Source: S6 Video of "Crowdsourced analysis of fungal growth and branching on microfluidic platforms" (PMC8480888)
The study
Several labs grew different filamentous fungi in identical microfluidic devices with straight channels and three maze designs (honeycomb, square, boomerang), and filmed them to compare hyphal growth speed, branching and navigation.

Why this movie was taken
It shows Rhizopus stolonifer (strain NRRL 66455, loaded as spores in liquid malt extract-yeast extract medium) in the boomerang maze, an open chamber with embedded V-shaped obstacles that require turns of more than 90 degrees. It is one of a set showing two species in each maze. Single panel, greyscale, label-free time-lapse; no fluorescent marker is described. The patterned layer is 10 µm high. No scale bar is visible in the frames supplied. Time zero is the frame where the hypha enters the maze. The printed clock runs from 00:00 to 08:00 over 33 frames, read here as hours:minutes, about 15 min per frame; this reading is inferred. The methods give 5 min intervals for the competition runs and 15 min for follow-up runs; which run this is is not stated.

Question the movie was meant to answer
How do the hyphae grow, branch and find their way among the obstacles, and do they leave the maze, and when?

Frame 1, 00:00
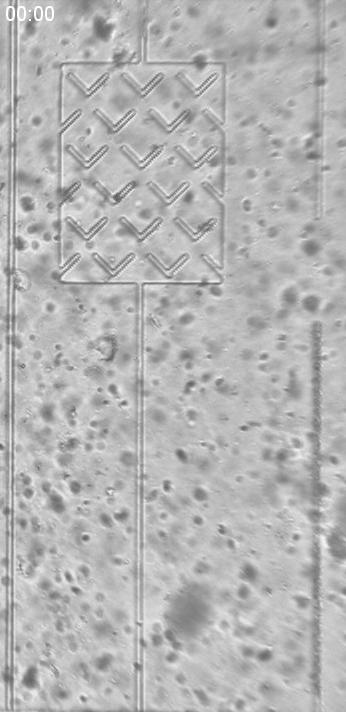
Rhizopus stolonifer is a fast-growing Mucoromycete whose hyphae are broad tubes, largely without cross-walls (coenocytic), so many nuclei share one continuous cytoplasm. As in other filamentous fungi, each hypha extends only at its tip: motors carry vesicles of wall material and membrane along the cytoskeleton to the apex, where they fuse, while turgor pushes the soft new wall outward and the wall behind it stiffens. Branching sets up new growing apices behind the leading one, letting a colony explore several routes at once.

Here that machinery meets a chamber with staggered V-shaped obstacles, entered through a narrow channel. A tip that strikes an arm must slide along it, and one caught inside a V must turn by more than 90 degrees or branch to escape. The experiment therefore asks whether tips hold a heading after deflection, when they branch, and whether any finds the exit.

The fungus is about to enter: growth already fills the short channel that faces the open sides of the Vs, and it ends about a tenth of a chamber length before the opening. The last stretch of that channel, the lanes between the obstacles and the long channel at the opposite end are still empty, so the opposite channel is the way out. The scattered dark, mostly blurred spots also lie outside the channels, so I would not count them as growth.

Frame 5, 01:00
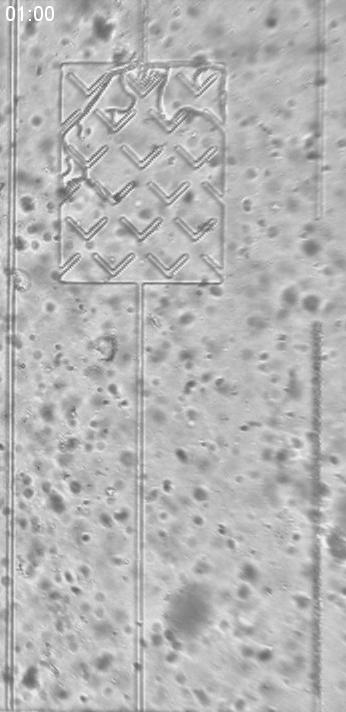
The fungus has turned one entry into several growing fronts, and *Rhizopus* branched almost as soon as it left the narrow channel. By 00:15 growth had run into the V facing the entrance while two tips already ran opposite ways along the entrance wall. *Neurospora* also branches at once on leaving a tight channel and splits when it meets a wall head-on (PMC6613077), so the same is probable here, though several hyphae entering together would look similar.

One front left the entrance wall, slid between obstacles to a side wall and reached the fourth of six rows by 00:45. A hypha has since run beside the neighbouring third-row V, probably branching from it, and now reaches a fourth-row V, with short side branches behind. The other front followed the entrance wall to the far corner by 00:45, sent a curl into the corner V and is now growing along that opposite side wall. Two branches dropped into second-row Vs: one has grown over an arm toward the opposite wall, while the other remains inside with a fork. Turgor probably presses each apex along the surface until it finds space, while branching supplies new tips. None has reached the exit.

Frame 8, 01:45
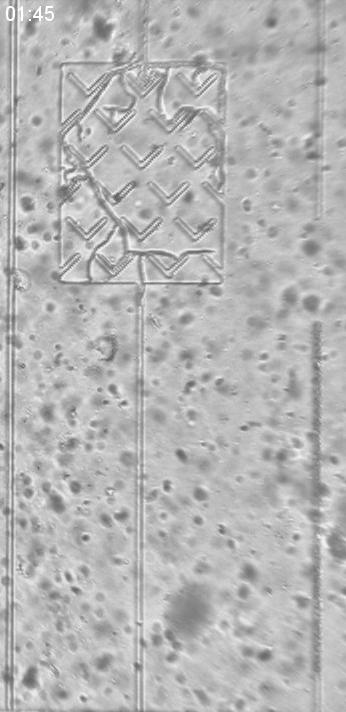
The fungus has found the exit, through a side branch rather than its leading apex. The hypha that slid beside the third-row V became the main route: by 01:15 it had passed the fourth-row V on a nearly straight diagonal to the sixth row, consistent with the apex keeping its heading after deflection.

There it met an arm and turned across the chamber by 01:30, passing over the exit. By 01:45 this hypha had crossed the next V almost to the far wall, while a new branch behind its tip grew between the two Vs and a little way into the exit channel. Another branch, a small bud at the fifth row at 01:15, reached the end wall well to one side of the exit. A further short branch left the second-row V on the opposite side from about 01:30, heading toward the third row.

The parent tip and branches advanced together, so wall-building vesicles were probably shared among several apices. In *Neurospora*, a hypha passing a side opening likewise grows on while a daughter branches into the gap, without any need for a chemical cue (PMC6613077). That could explain the exit branch, but chance or a cue cannot be excluded. The opposite-wall growth advanced more slowly, to the fourth row.

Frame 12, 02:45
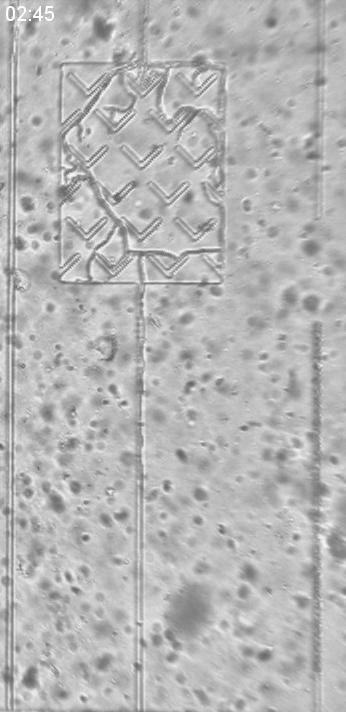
The fungus has now left the maze: its exit branch is extending down the outlet channel, covering about four-fifths of a chamber length in the hour. The front advances at every step without acceleration, and slightly less in the last one, so vesicle delivery and turgor have roughly kept pace with tip growth. The walls leave this apex one direction, and I see no side branches behind it; the narrow lane may simply leave them no room.

Inside, the crossing hypha hit the far wall by 02:00 and then grew both ways along it, much like the split that follows a head-on collision in *Neurospora* (PMC6613077). One arm filled the nearby sixth-row pocket. The other turned back toward the entrance, lined the wall by 02:15, and from 02:30 curved round the underside of the fourth-row arm to reach the arm's free end. The growth that came down this wall from above stayed in the pocket on the other side of that arm. The short second-row branch reached its present length by about 02:15, just short of the third-row V.

A second front came into view in the neighbouring straight channel at about 02:30, so more of the colony is advancing in parallel. Most central lanes remain empty: the fungus escaped without filling the maze.

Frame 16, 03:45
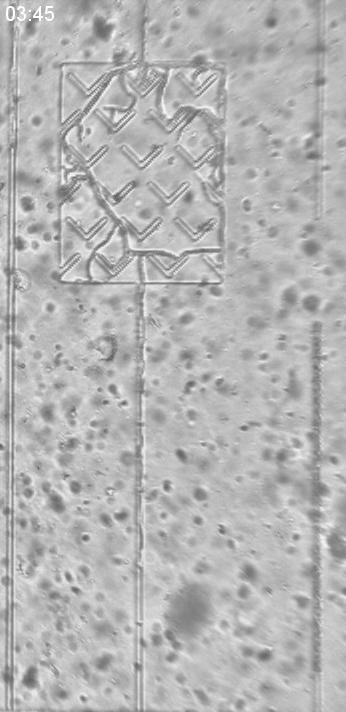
The escaped hypha is still extending down the outlet but is clearly slowing: it gained a little over a third of a chamber length this hour, against about four-fifths in the hour before. Two-thirds of that gain came by 03:15, and the front then crept on at a falling pace. The apex is probably receiving or fusing fewer wall-building vesicles, or has less effective turgor. Longer transport, local depletion of medium in the narrow lane or friction against its walls could each contribute, and the frames cannot separate them.

The neighbouring straight channel behaves differently: its front gained about two-fifths of a chamber length at a steady or slightly rising pace. The colony as a whole is therefore not slowing, which points to something local to the escaped hypha or its lane.

No side branches are visible in the outlet. Inside, the established hyphae keep their courses, as expected where growth is confined to apices and older walls have stiffened. The clearest addition is small: the hypha that turned back along the far wall rounded the free end of the fourth-row arm by about 03:15 and then stopped. The central lanes remain largely empty.

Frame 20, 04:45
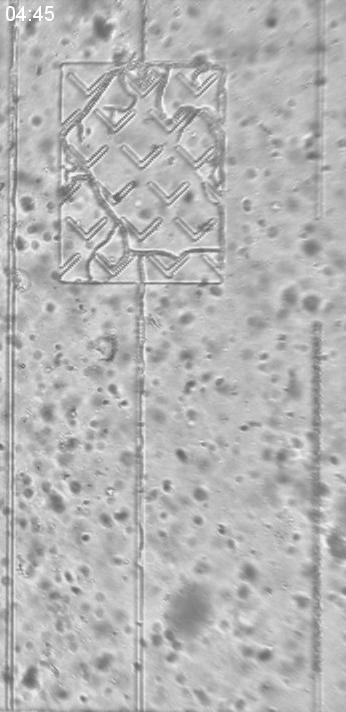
The fungus is now advancing mainly along the neighbouring straight channel, while its escaped hypha creeps. The neighbouring front gained about three-fifths of a chamber length this hour, faster than the hour before, and has drawn level with the maze's end wall. The outlet front gained only about a sixth of a chamber length, in small even steps, as a thin line along one wall of the lane.

The escaped apex is therefore slow but not stopped: its wall-building machinery is still working at a steady, reduced rate. Because the neighbouring tip sped up at the same time, a device-wide cause such as temperature or general exhaustion of the medium is unlikely. Local nutrient depletion, wall friction or a weaker vesicle supply to that one apex remain possible, and the pressing of the hypha against one wall would fit friction, though that is a guess.

Within the maze, the other hyphae hold their positions, and the short second-row branch still ends just short of the third row. Those apices have largely finished exploring, whether blocked by walls or not.

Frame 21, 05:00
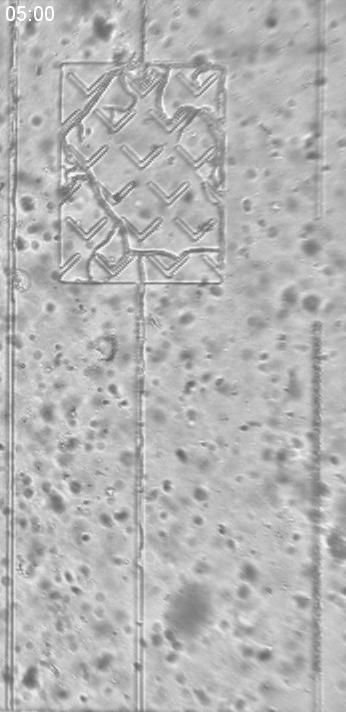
The fungus is quiet inside the maze but still growing in both straight lanes outside it: over these 15 minutes no apex among the obstacles makes an advance I can separate from frame-to-frame flicker. The escaped hypha adds about a twenty-fifth of a chamber length in the outlet, the same small step as in the previous hour, against about a fifth per frame when it first left. The neighbouring front gains about a tenth of a chamber length, less than in its previous few steps.

The escaped apex thus keeps a low, regular rate rather than pausing, as expected if wall material still arrives but more slowly. The neighbouring tip may now be starting to slow as well, though one interval is too short to decide. The maze hyphae keep their width and course, with no visible collapse; stiffened walls could hold that shape even if turgor had fallen somewhat.

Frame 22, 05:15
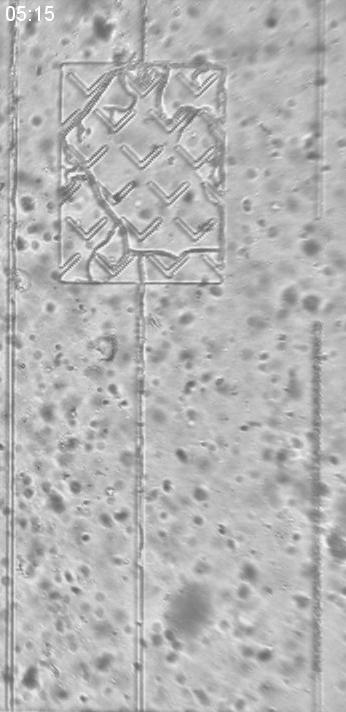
The fungus may be starting a new apex inside the maze: the short side branch near the second-row side wall has put out a small bulge on its flank, behind its old tip. A new site of wall softening and vesicle delivery has probably been set up there, well behind the colony's front. In *Rhizopus stolonifer*, branches from behind the apical zone can take over growth when the apex is damaged (PMC7138781), but nothing here shows damage, so I take this only as evidence that older hyphae can still branch.

Outside the maze, the escaped hypha adds another small step in the outlet, equal to the last one. The neighbouring front gains only about a twentieth of a chamber length, roughly half its previous step, so it too now seems to be slowing.

The other established hyphae keep their width, course and contacts with the obstacles, so nothing suggests collapse or retraction. The second-row branch on the opposite side still ends just short of the third row.

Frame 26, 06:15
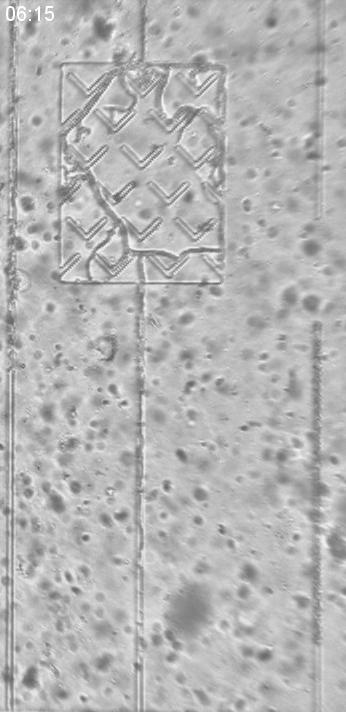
The fungus is still growing on both sides of the maze, and faintly inside it. The escaped hypha gains about a sixth of a chamber length in the outlet, as in earlier hours, with a larger step at 06:15. There its tip region has changed from a thin line along one wall to an irregular filling of the lane, and dark patches have appeared at points behind the tip. These are probably short side branches, though folds of the hypha against the walls could look alike.

The neighbouring front, already past the maze's end wall, gains about a quarter of a chamber length, less than half its pace between 03:45 and 04:45. Both lanes have therefore slowed, but about two hours apart, which fits a limit that builds up locally in each lane better than a change affecting the whole device. Poor supply through the narrow entrance is a weaker explanation, because the apical 500 µm of *R. stolonifer* can sustain its own growth when cut off from the rest (PMC7138781).

Within the maze, the bulge near the second-row side wall has become a short hooked branch. A small bump has formed at the base of the branch leading to the end wall. The other tips hold their positions.

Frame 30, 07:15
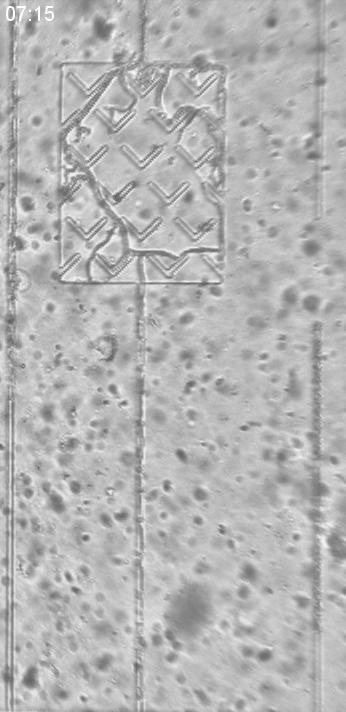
The escaped hypha is now the faster of the two fronts: it gains about a fifth of a chamber length in the outlet, with its longest step between 07:00 and 07:15, and has nearly crossed the visible part of that channel. Behind its tip, the dark patches have become denser and more numerous along the lane, probably side branches filling it. An apex that had crept for hours has thus recovered slightly, which argues against steadily failing turgor or supply.

The neighbouring front slows further, gaining about an eighth of a chamber length in small steps, against about a quarter in the hour before. Falling nutrients or oxygen, friction, or weaker delivery of wall material could each contribute there, and the frames cannot separate them. The two lanes again change independently, so local conditions or the state of each tip probably matter more than any shared limit.

In the maze, the second-row branch and the new hook show no clear extension. The main diagonal hypha keeps its width and course, although its internal texture varies between frames. Cytoplasm may still be moving there, but small focus changes could look the same. Nothing collapses, so tips that have stopped need not mean dead hyphae.

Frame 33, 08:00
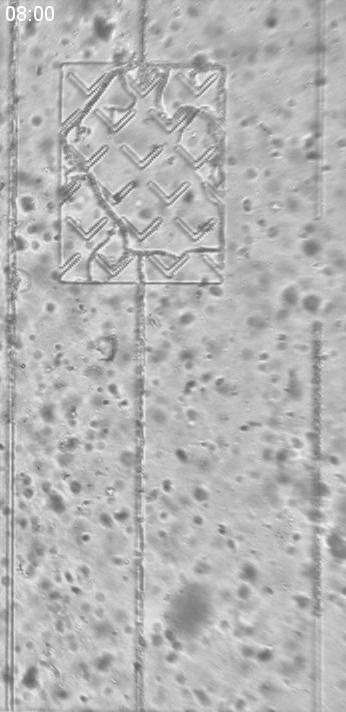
The fungus ends the movie still growing in both straight lanes, with its maze network largely static. The escaped hypha runs through the last visible part of the outlet by about 07:30, and the irregular filling behind it continues to thicken. The neighbouring front gains roughly a tenth of a chamber length in 45 minutes, close to the previous hour's reduced pace, so its tip-building machinery is limited rather than shut down.

The leading hypha beside the first and second rows looks smoother and about a tenth narrower by 08:00, and the main diagonal looks slightly smoother. Cytoplasm may have been redistributed, or turgor may have dropped a little, but a focus change could look the same. The network neither collapses nor retracts, and the second-row branch still ends just short of the third row.

*Rhizopus* therefore solved this maze early: deflected apices often held their headings, and a side branch entered the exit about 01:45 after entry and kept growing away from it. It never searched most central lanes. Why growth slowed in each lane, at different times, remains open; local depletion and friction are still guesses.

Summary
Rhizopus* explores by tip growth. Vesicles probably deliver new wall to each apex, turgor extends it, and branches add apices behind. At 00:00 growth stood just short of the opening; by 00:15 it had fanned out around the first V and both ways along the entrance wall. One front followed a side wall, slid beside a third-row V and ran diagonally to the sixth row by 01:15; another followed the entrance wall to the opposite side. A side branch entered the exit about 01:45, while the parent tip passed over it, hit the far wall by 02:00 and sent growth both ways along it. The escaped hypha covered about four-fifths of a chamber length by 02:45, a little over a third in the next hour, then about a sixth per hour. It never stopped, sped up slightly after 06:00 and ran out of view by about 07:30. A second front entered view in the neighbouring channel about 02:30, was fastest between 04:00 and 04:45, then slowed. Inside the maze, late growth was limited to a small hooked branch and a bump from about 05:15; most central lanes stayed empty.

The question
The movie answers this largely. The fungus clearly leaves: the exit branch enters at about 01:45 and travels the visible outlet by about 07:30. Deflected apices slid along surfaces, and the main hypha held a straight diagonal past the fourth row to the sixth (01:00 to 01:15). It then turned across the chamber at an arm, so heading was not always kept. Branches opened additional routes, including the exit, and growth that turned back along the far wall curved round a fourth-row arm by 02:45. This resembles *Neurospora*, where glancing contact preserves heading, head-on contact splits the apex, and a side opening is entered by a daughter branch (PMC6613077). The movie does not show why tips branch, nor whether they sense the exit. Without a scale bar, speed is only relative.

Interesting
1. The outlet tip slowed to about a fifth of its first speed while the neighbouring front was speeding up, and the neighbour slowed about two hours later. I am confident of the timing, unsure of the cause: local depletion, wall friction or vesicle supply. Supply from behind alone seems less likely, since the apical 500 µm of *R. stolonifer* can sustain its own growth (PMC7138781). Refreshing the medium in one lane, varying lane width, or imaging labelled vesicles would separate these.

2. A branch found the exit while its parent passed over the opening. Branching may act as a backup search, but one event could be chance. Repeating with the exit moved or closed, and mapping branch positions, would test it.

3. Part of the leading hypha became smoother and about a tenth narrower by 08:00, while both outside fronts still grew. Cytoplasm may have been withdrawn or turgor lowered; my confidence is low, because focus could mimic this. Labelled nuclei and a viability dye would show whether that hypha is alive and emptying, and a mild osmotic shift could probe turgor. Tracing hyphae back to the inlets would show whether both lanes share one mycelium.

